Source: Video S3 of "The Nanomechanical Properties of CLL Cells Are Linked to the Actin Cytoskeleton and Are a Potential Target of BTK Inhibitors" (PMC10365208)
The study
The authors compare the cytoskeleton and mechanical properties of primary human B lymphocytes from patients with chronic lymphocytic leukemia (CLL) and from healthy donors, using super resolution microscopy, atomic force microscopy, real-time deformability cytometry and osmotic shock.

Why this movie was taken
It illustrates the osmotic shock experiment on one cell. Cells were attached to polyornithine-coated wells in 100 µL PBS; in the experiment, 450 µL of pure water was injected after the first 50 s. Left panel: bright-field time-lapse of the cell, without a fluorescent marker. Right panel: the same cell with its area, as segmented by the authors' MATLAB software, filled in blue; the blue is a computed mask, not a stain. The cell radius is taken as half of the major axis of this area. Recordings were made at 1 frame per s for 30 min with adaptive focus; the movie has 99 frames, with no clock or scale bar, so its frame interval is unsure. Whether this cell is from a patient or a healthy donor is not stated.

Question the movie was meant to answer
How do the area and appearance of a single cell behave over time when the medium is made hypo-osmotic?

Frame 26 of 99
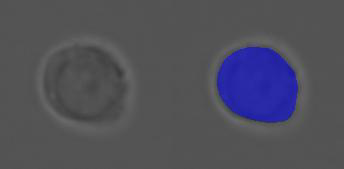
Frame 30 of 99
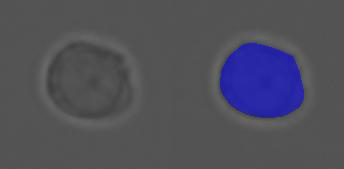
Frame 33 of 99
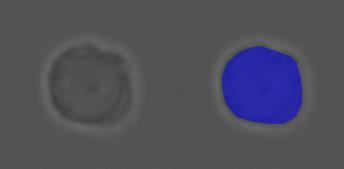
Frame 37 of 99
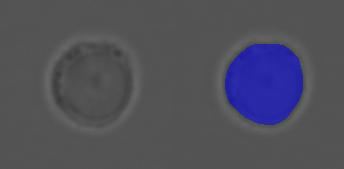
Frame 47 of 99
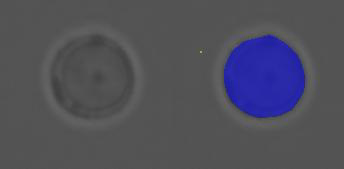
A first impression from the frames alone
The swelling cell spins in one sense, and the turning slows as the swelling slows. Seen: a granule goes from the right flank to past the top by about frame 51-53. Dark material on the opposite flank moves along the bottom and, from about frame 73, up the right flank. All of this turns in one sense. By eye, the first granule turns roughly 3 degrees per frame, the later one under 2, and the later one almost stalls after about frame 90. Features run around the rim rather than across the face, so this is a spin about the viewing axis; true rolling on the substrate (the word used in the notes) would carry them over the cell and translate it. Inference: progressive, uneven release of polyornithine contacts could let the swelling cell pivot, or cortical or microtubule-driven flow could turn the contents. A constant sense over most of the movie is not expected from thermal motion. A link to swelling rate is only a correlation, and the two granules may sit at different depths.

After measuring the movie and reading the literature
A swelling white blood cell slowly turns
In the one cell filmed, the visible contents of a human B cell swelling in diluted medium turn about half a revolution in one direction, in bouts that could not be tied to how fast it swells.

The missing pieces come first. This is 1 cell in 1 live movie. No membrane or nuclear marker separates spin of the cell from circulation inside it, no second live cell could be tested, and the frames before the shock are too few to say whether turning began with it. The claimed slowing with swelling is not supported: turning comes in bouts, fastest at frames 40-55 and slowest at 55-70 although the area grows at about the same rate, and neither block size gives a significant correlation. The rim corners do not clearly turn with the granules.

What is seen is turning of the contents. Unwrapped around the cell centre, granules trace continuous slanted lines, anticlockwise on screen. Successive-frame correlation gives 1.89 ± 0.37 degrees per frame, about 170 degrees over frames 10-99; 9 of 9 ten-frame blocks are positive, though only 62 of 89 single steps are. Unrotated test frames give about zero, and imposed turns regain their sign. The two tracked granules move at 3.1 and 1.65 degrees per frame, the second nearly stalling after frame 89, as the reader judged.

From frame 40, 8 of 8 sectors turn the same way in 4 of 4 blocks, and radial bands agree on average. I therefore favour a whole-body pivot, at about 60%, but this is inference. Against it, one inner band lags at 55-70, another leads at 70-85, sectors disagree at 24-40, and a granular crescent appears abruptly near 50-53, suggesting tilt, a focus change or nuclear displacement.

The cause is untested. A free sphere of this size would wander many degrees per frame by standard physics, so thermal motion deserves more weight than the first reader gave it. Here the wandering is smaller, and demeaned, resampled steps almost never reach the observed total, although that null removes slow wandering. Uneven contact release is the simplest account; residual flow and cytoskeletal torque are not excluded. One cell says nothing about a preferred handedness.

The source paper reports radius, swelling ratio and time constant, not rotation. Fig. 3A is too sparse to test, and images S8-S10 could not be opened. The nearest paper opened describes one-sense nuclear and cytoplasmic turning in isolated epithelial cells; lymphocytes also rotate in electric fields, and swelling weakens traction in other cells. What remains new is one instance in a swelling B cell: real motion, probably mundane.

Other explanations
1. Granules and cytoplasm circulate inside a stationary membrane, with or without the nucleus (about 25%). For: band lag at 55-70, outline not turning before frame 37. Against: bands agree on average over 40-98, and a face patch keeps near rim speed at 38-53. Not excluded.
2. Thermal pivoting as sole cause (about 10%). For: standard Stokes-Einstein physics gives about 8-11 degrees rms per frame for a free 4.5 µm sphere at an assumed 5-10 s per frame, so large wandering is ordinary for a free cell (inference). Against: measured wandering is smaller, and resampled demeaned steps reach the observed total in at most 5e-5 of draws; demeaning removes slow wandering, so this null is too strict.
3. Residual swirl after injection (about 10%). For: frames 7-9 are defocused around the likely injection. Against: turning is faster at 40-55 than at 10-40 and net translation is small. No flow tracer; not excluded.
4. Out-of-plane tilt or successive granules entering focus (about 5% as the main cause, likely contributory at 50-53). Against: streaks continuous over 30-45 frames.
5. Tracking, drift or decode artefact (under 3%). Against: nulls near zero, sign recovery, granules followed by eye.

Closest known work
Nearest opened: PMC12387757, singly isolated Caco-2 cells with clockwise nuclear rotation and cytoplasmic circulation in the same sense, needing actin and myosin II, over hours; slower on poly-L-lysine. Same: one-sense turning of the contents of a single cell. Differs: spread epithelial cells, many cells with one shared sense, no osmotic shock.
PMC3540069 (opened): lymphocytes and other white cells self-rotate in an applied AC field; rotation axis perpendicular to the field; melan-a cells at tens to hundreds of rpm. Same: turning lymphocytes. Differs: field-driven.
PMC10579240 (opened): traction falls as C2C12 cells swell and partial detachment is suggested. Same: hypotonic loosening. Differs: no rotation in the passages read.
PMC7750460 (opened): hypotonic CHO cells swell, bleb and detach. Differs: no cell rotation in the passages read.
Left as new: only that such turning occurs in one B cell under hypotonic swelling. Ten title-and-abstract searches found no such report; reports outside open abstracts could be missed.

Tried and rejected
Swelling-rate link: not significant at two block sizes. Rolling along the floor: rotation versus centre drift rho -0.33, p=0.38 (9 blocks) and 0.03, p=0.96 (6 blocks), little net shift. Artefact: nulls and imposed rotations. Pre-shock comparison: tried, too short and mixed. Rigid-body test by radial band: agrees on average over 40-98 but fails in two shorter windows, and is too noisy at 10-40. Tracking the first granule in the 0.75-0.9 band lost it; only its rim track is used. Outline as membrane marker: uninformative after frame 37. Texture-energy centroid: too noisy for a rate. Ring outside the cell: median 0.92 degrees per frame with weak correlation; it contains the cell's halo, so it is not a clean negative control. Time base: the 46-frame swelling constant against the paper's medians of 3.8-4.8 min suggests about 5-6 s per frame; taking the defocus at frames 7-9 as the 50 s injection suggests somewhat longer. Rates are kept per frame.

